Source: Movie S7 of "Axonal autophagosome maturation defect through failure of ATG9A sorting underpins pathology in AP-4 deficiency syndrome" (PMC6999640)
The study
The authors use mice lacking Ap4e1, which encodes the epsilon subunit of the adaptor complex AP-4, and neurons cultured from them, to ask what AP-4 does in neurons, especially in axons and in autophagy.

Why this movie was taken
It belongs to a set (Movies S5 to S8) of short cropped clips of growing axons from wild-type and knockout cultures. The label "KO I" marks this one as a knockout example; the file has no further caption. Mouse hippocampal neurons, about 6 days in culture, were transfected with GFP, which fills the cell and shows its shape; it does not mark any particular organelle. The display is inverted, so GFP signal is dark on a pale background. Single panel, 10 frames, one every 5 min, with a printed clock from 0 to 45 min. No scale bar is visible in the frames. In fixed cells the authors defined an axonal swelling as a compartment more than twice the width of the axon shaft.

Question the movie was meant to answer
Do swellings along a knockout axon change in number, size or position over time, and how long does each last?

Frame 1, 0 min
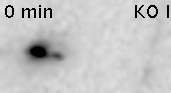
The growing tip region of a hippocampal axon lacking AP-4 holds most of its visible cytoplasm in one compact, GFP-filled body, with a short, thin process ending in a slight thickening. A growing axon is normally a thin tube of microtubules and membrane. Motors carry vesicles, ER and mitochondria along it, and a motile growth cone at its end adds membrane and probes with actin-driven protrusions. From other work, AP-4 sorts cargo out of the trans-Golgi network, including ATG9A, a membrane protein needed to build autophagosomes. Without AP-4, ATG9A builds up at the Golgi and is scarce in the axon, which could impair the autophagy that clears organelles there.

The clip tests whether swellings on such an axon come and go or persist. GFP reports the volume of cytoplasm, so the intense signal means a thick compartment, but not what fills it. The body is far wider than the process beside it and would probably meet the swelling criterion, though a rounded growth cone could look similar. On its other side I can make out at most a trace of shaft, probably too thin to register at this contrast. No GFP-filled axon is evident ahead of the short process. One frame cannot show whether the tip is advancing or stalled.

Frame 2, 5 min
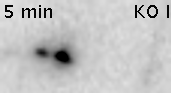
The axon has shifted most of its visible cytoplasm forward: the largest GFP-filled body now lies where the thin process ended 5 min ago and slightly beyond. A smaller body remains near the first one's old site, joined to it by a narrow, faint neck. The short process was therefore probably a leading protrusion, which the cytoplasm has since filled.

In other growing axons, actin pushes out a protrusion, then microtubules and organelles enter and engorge it while the region behind narrows into shaft. That sequence fits here, and would make the large body partly or wholly a growth cone. Alternatively, a swelling slid along the axon and left some contents behind, or one compartment drained as its neighbour filled; 5 min sampling cannot separate these. Either way, the large accumulation did not stay fixed in place. The smaller body could be a new swelling or a remnant still emptying. GFP cannot show whether trapped organelles hold it open.

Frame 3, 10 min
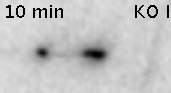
The axon's leading body has moved forward again, farther than in the first interval, and has drawn out along its direction of travel. The smaller body has stayed where it was, and a thin, faint shaft now spans the widened gap. This favours a growth cone advancing and leaving consolidated axon behind it: in other neurons, the rear of the cone narrows as microtubules bundle and the membrane contracts around them. An alternative is an axonal wave, a growth-cone-like, actin-rich bulge that travels along an existing shaft. The new shaft is so faint that an equally thin axon ahead could go unseen.

The stationary body is now the better candidate for a true swelling. It is rounder and has not obviously shrunk, which weakens the idea of a remnant still emptying forward. It holds about six times as much GFP per unit length as the shaft beside it. If both are round in section, that means roughly 2.5 times the width, although blur makes them look similarly wide. It has lasted at least 5 min. Slowed organelles could hold it open, as impaired autophagy might predict, but GFP cannot show this.

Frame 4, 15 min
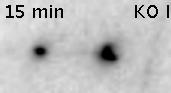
The axon's leading body keeps advancing, but now its rear catches up faster than its front moves on, so the stretched body of 10 min has gathered into a shorter, broader triangle with one corner pointing forward. This fits a growth cone: actin-based spreading probably widens the front while actomyosin contraction and microtubule bundling draw the rear into shaft. A travelling axonal wave could look similar. The stronger GFP signal suggests thicker cytoplasm, though a focus change could contribute.

The smaller body has not followed; if anything it sits very slightly farther back, and it is at least as full as before. The shaft between the two has lengthened and is barely detectable. The body therefore shows no sign of draining forward, and it now qualifies as a swelling that has lasted at least 10 min in nearly one place. Stalled organelles or local adhesion to the substrate could hold it there; cytoplasmic GFP cannot tell these apart. No additional swelling has appeared along the new shaft.

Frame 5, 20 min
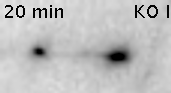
The axon's leading body is moving forward as a unit again, its front and rear now advancing by similar amounts. It has lost the broad triangular rear of 15 min and become an oval aligned with the direction of travel. A growth cone often alternates like this between spreading and streamlined forms: lateral protrusions probably lost adhesion and were pulled in while microtubules and cytoplasm pushed forward along one line. A travelling wave remains possible, since a very thin axon ahead could escape detection.

The shaft behind is slightly easier to follow, with a faint thickening partway along. Some cytoplasm may have been left there or be in transit, but it is too weak to call a new swelling.

The smaller body has held its place for at least 15 min, though it now looks a little smaller. It may be losing some cytoplasm, or focus may have shifted; the next frames should show whether the shrinkage continues. A long-lived position need not mean a fixed volume.

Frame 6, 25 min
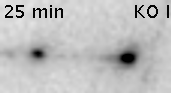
The axon's leading body has advanced again, with its rear moving farther than its front, so the elongated oval of 20 min is now compact and rounded. This repeats the stretch-then-gather rhythm seen between 10 and 15 min, as expected of a growth cone whose rear contracts after each forward push. A faint, tapering stretch of GFP trails just behind it, probably cytoplasm still being squeezed into new shaft. A weak fringe on one side of the front could be a thin lamella, though blur could contribute.

The faint mid-shaft thickening of 20 min is no longer there; only weaker patches lie closer to the stationary body. It was not a lasting swelling, and may have been cytoplasm in transit or noise.

The smaller body persists at nearly the same site, now for at least 20 min. Its core is slightly paler, but its total GFP signal has not changed since 20 min. It therefore shows no continued emptying in this interval, and a small focus change probably explains the paler core. A faint patch has appeared on the axon behind it, too weak to call a swelling.

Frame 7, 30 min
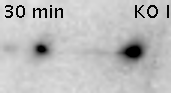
The axon's tip has nearly paused. The leading body, the stationary swelling and the faint patch behind it have all moved sideways together, which points to stage drift or the whole axon shifting. Measured against the swelling, the leading body gained only a little ground, far less than in earlier intervals. It has refilled into a larger teardrop, broad in front and tapering into the shaft. A growth cone in a slow phase could look like this, with cytoplasm and organelles probably arriving faster than the front extends, although sharper focus may exaggerate the gain.

The swelling has now persisted for at least 25 min. It is compact and round, and its GFP signal has recovered, so the dimming at 20 and 25 min was more likely focus than the slow emptying I suggested. Part of the shaft ahead of it is clearer and still thin, with no new swelling. The patch behind the swelling remains faint.

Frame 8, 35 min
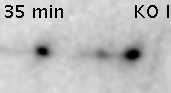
The axon's tip has stopped advancing and lost volume, while a new thickening has formed in the shaft a short way behind it. Measured against the stationary swelling, which again shares a sideways shift with the rest of the axon, the front of the leading body has slipped back slightly, and its teardrop has shrunk to a small oval. The growth cone may have stalled, with part of its cytoplasm drawn back into the shaft. Equally, a packet or axonal wave may be heading for the tip: in cultured hippocampal neurons, the growth cone is pulled back and is smallest just before an incoming actin wave merges with it (PMC5741660). Sampling at 5 min hides the direction, and cytoplasmic GFP does not report actin.

The thickening is clearer than the faint one of 20 min. It is about twice as bright as the shaft on either side but not measurably wider, so whether it meets the twofold width criterion is uncertain, and its persistence is untested. The older swelling has lasted at least 30 min with little change in size, so focus alone is unlikely to explain the tip's shrinkage. Behind it, the faint patch has given way to a thin trace of shaft, so it was not a stable swelling.

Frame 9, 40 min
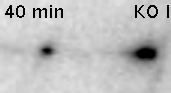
The axon's tip has restarted: measured against the older swelling, the leading body's front has moved well forward and its rear less so, leaving it longer and fuller. The pause at 35 min was therefore brief. The thickening just behind the tip has gone, leaving thin shaft that widens into the rear of the leading body. A packet or axonal wave that merged with the growth cone would explain both changes. In other hippocampal neurons the cone is smallest just before a wave arrives and largest as the two merge (PMC5741660), which matches this order. Whether waves add net length is disputed: one study links their arrival to growth spurts (PMC4805541), while another finds no boost to outgrowth (PMC5741660). The thickening's excess GFP was only about a third of what the tip gained, so other cytoplasm probably entered too. Thickened cytoplasm falling back into an already recovering tip could look similar.

The candidate new swelling thus lasted under 10 min. The older one has persisted for at least 35 min, now a little smaller, within its earlier fluctuations. It has shifted forward in view, but a faint, oblique line crossing ahead of the tip has shifted by about the same amount, so this is drift rather than sliding along the axon.

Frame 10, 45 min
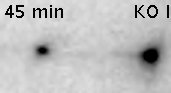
The axon's tip is still advancing, but its rear is closing up faster than its front extends, so the long leading body of 40 min has become shorter, broader and nearly round. This is another stretch-then-gather cycle, and probably reflects rear contraction and microtubule bundling after the last forward push. The tip has now reached the faint, oblique line ahead of it, possibly another thin neurite. The weak fringe flaring from both flanks lies along that line, so it may be simple overlap rather than new lamella or filopodia, although the growth cone could also be starting to spread along it.

The older swelling has moved back in view while the tip went forward, undoing its shift at 40 min. The line ahead moved back with it, so the swelling is holding its place while the field drifts. The shaft between swelling and tip has lengthened, with no new swelling.

Over the clip, this knockout axon kept one compact swelling for at least 40 min while fainter thickenings vanished within 10 min. AP-4 loss therefore did not stop its growth, but what sustains the swelling remains unseen, and one axon cannot show whether its persistence depends on AP-4.

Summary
This axon, lacking AP-4, kept growing while it maintained a compact swelling behind its tip. In other growing axons, actin-driven protrusions lead; microtubules, organelles and cytoplasm then fill them, and the rear narrows into shaft. The cytoplasmic GFP fits that sequence. At 0 min most visible cytoplasm lay in one body with a short leading process. By 5 min the larger volume had moved forward, leaving a smaller body near its original site. The leading body, probably the growth cone, then advanced in stretch-and-gather cycles (elongated at 10, 20 and 40 min; compacted at 15, 25 and 45 min), leaving very thin shaft behind. It nearly paused at 30 min and slipped back slightly at 35 min, when a faint thickening appeared in the shaft. By 40 min the thickening had gone and the tip was fuller and advancing again. The swelling stayed nearly in place, fluctuating slightly in size. GFP shows volume, so the contents, autophagy and motors remain unseen.

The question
Partly. Treating the leading body as a growth cone, the axon kept one clear swelling from 5 to 45 min. It lasted at least 40 min, with its end unseen, and varied modestly in size without clear net growth or loss. From 25 min its shifts in view match those of a faint line ahead of the tip, so they are drift. Its GFP per unit length, at least six times the shaft's, implies more than twice the shaft's width. Fainter thickenings at 20 and 35 min were each gone by the next frame, so they lasted under 10 min. The first probably fell short of the twofold criterion; the second is borderline. If the leading body is instead a mobile swelling on an undetectably thin axon, the count becomes two.

The sister clips add context. Both wild-type axons also left a small body behind the tip, but it dwindled in place and was gone within about 15 min; the other knockout kept a large one for at least 35 min. This fits longer-lived swellings without AP-4, as do the numerous swellings reported in cultured knockout hippocampal axons (PMC5940238). Two chosen clips per genotype cannot establish it.

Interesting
First, the lasting swelling emerged near where the main body had been (0 to 5 min). Wild-type tips deposit bodies too, so the knockout difference may lie in clearing them rather than making them. Confidence is moderate for deposition and low for the difference. Faster imaging with microtubule, mitochondrial and lysosomal markers in both genotypes could show what stays behind.

Second, the shaft thickening at 35 min coincided with a shrunken, stalled tip and had disappeared when growth resumed at 40 min. Growth cones pulled back before a wave and enlarged on merging behave this way (PMC5741660). Confidence is low: this happened once, its direction was unseen, and a wild-type tip also shrank and refilled. Imaging GFP with an F-actin probe every few seconds would test it.

Third, the swelling held its place and most of its volume while the tip moved away, suggesting local retention rather than simple drainage. Confidence in its persistence is high, but low in the cause. Photobleaching its GFP would test cytoplasmic exchange; organelle and adhesion markers, with AP-4 re-expression, would test mechanism.

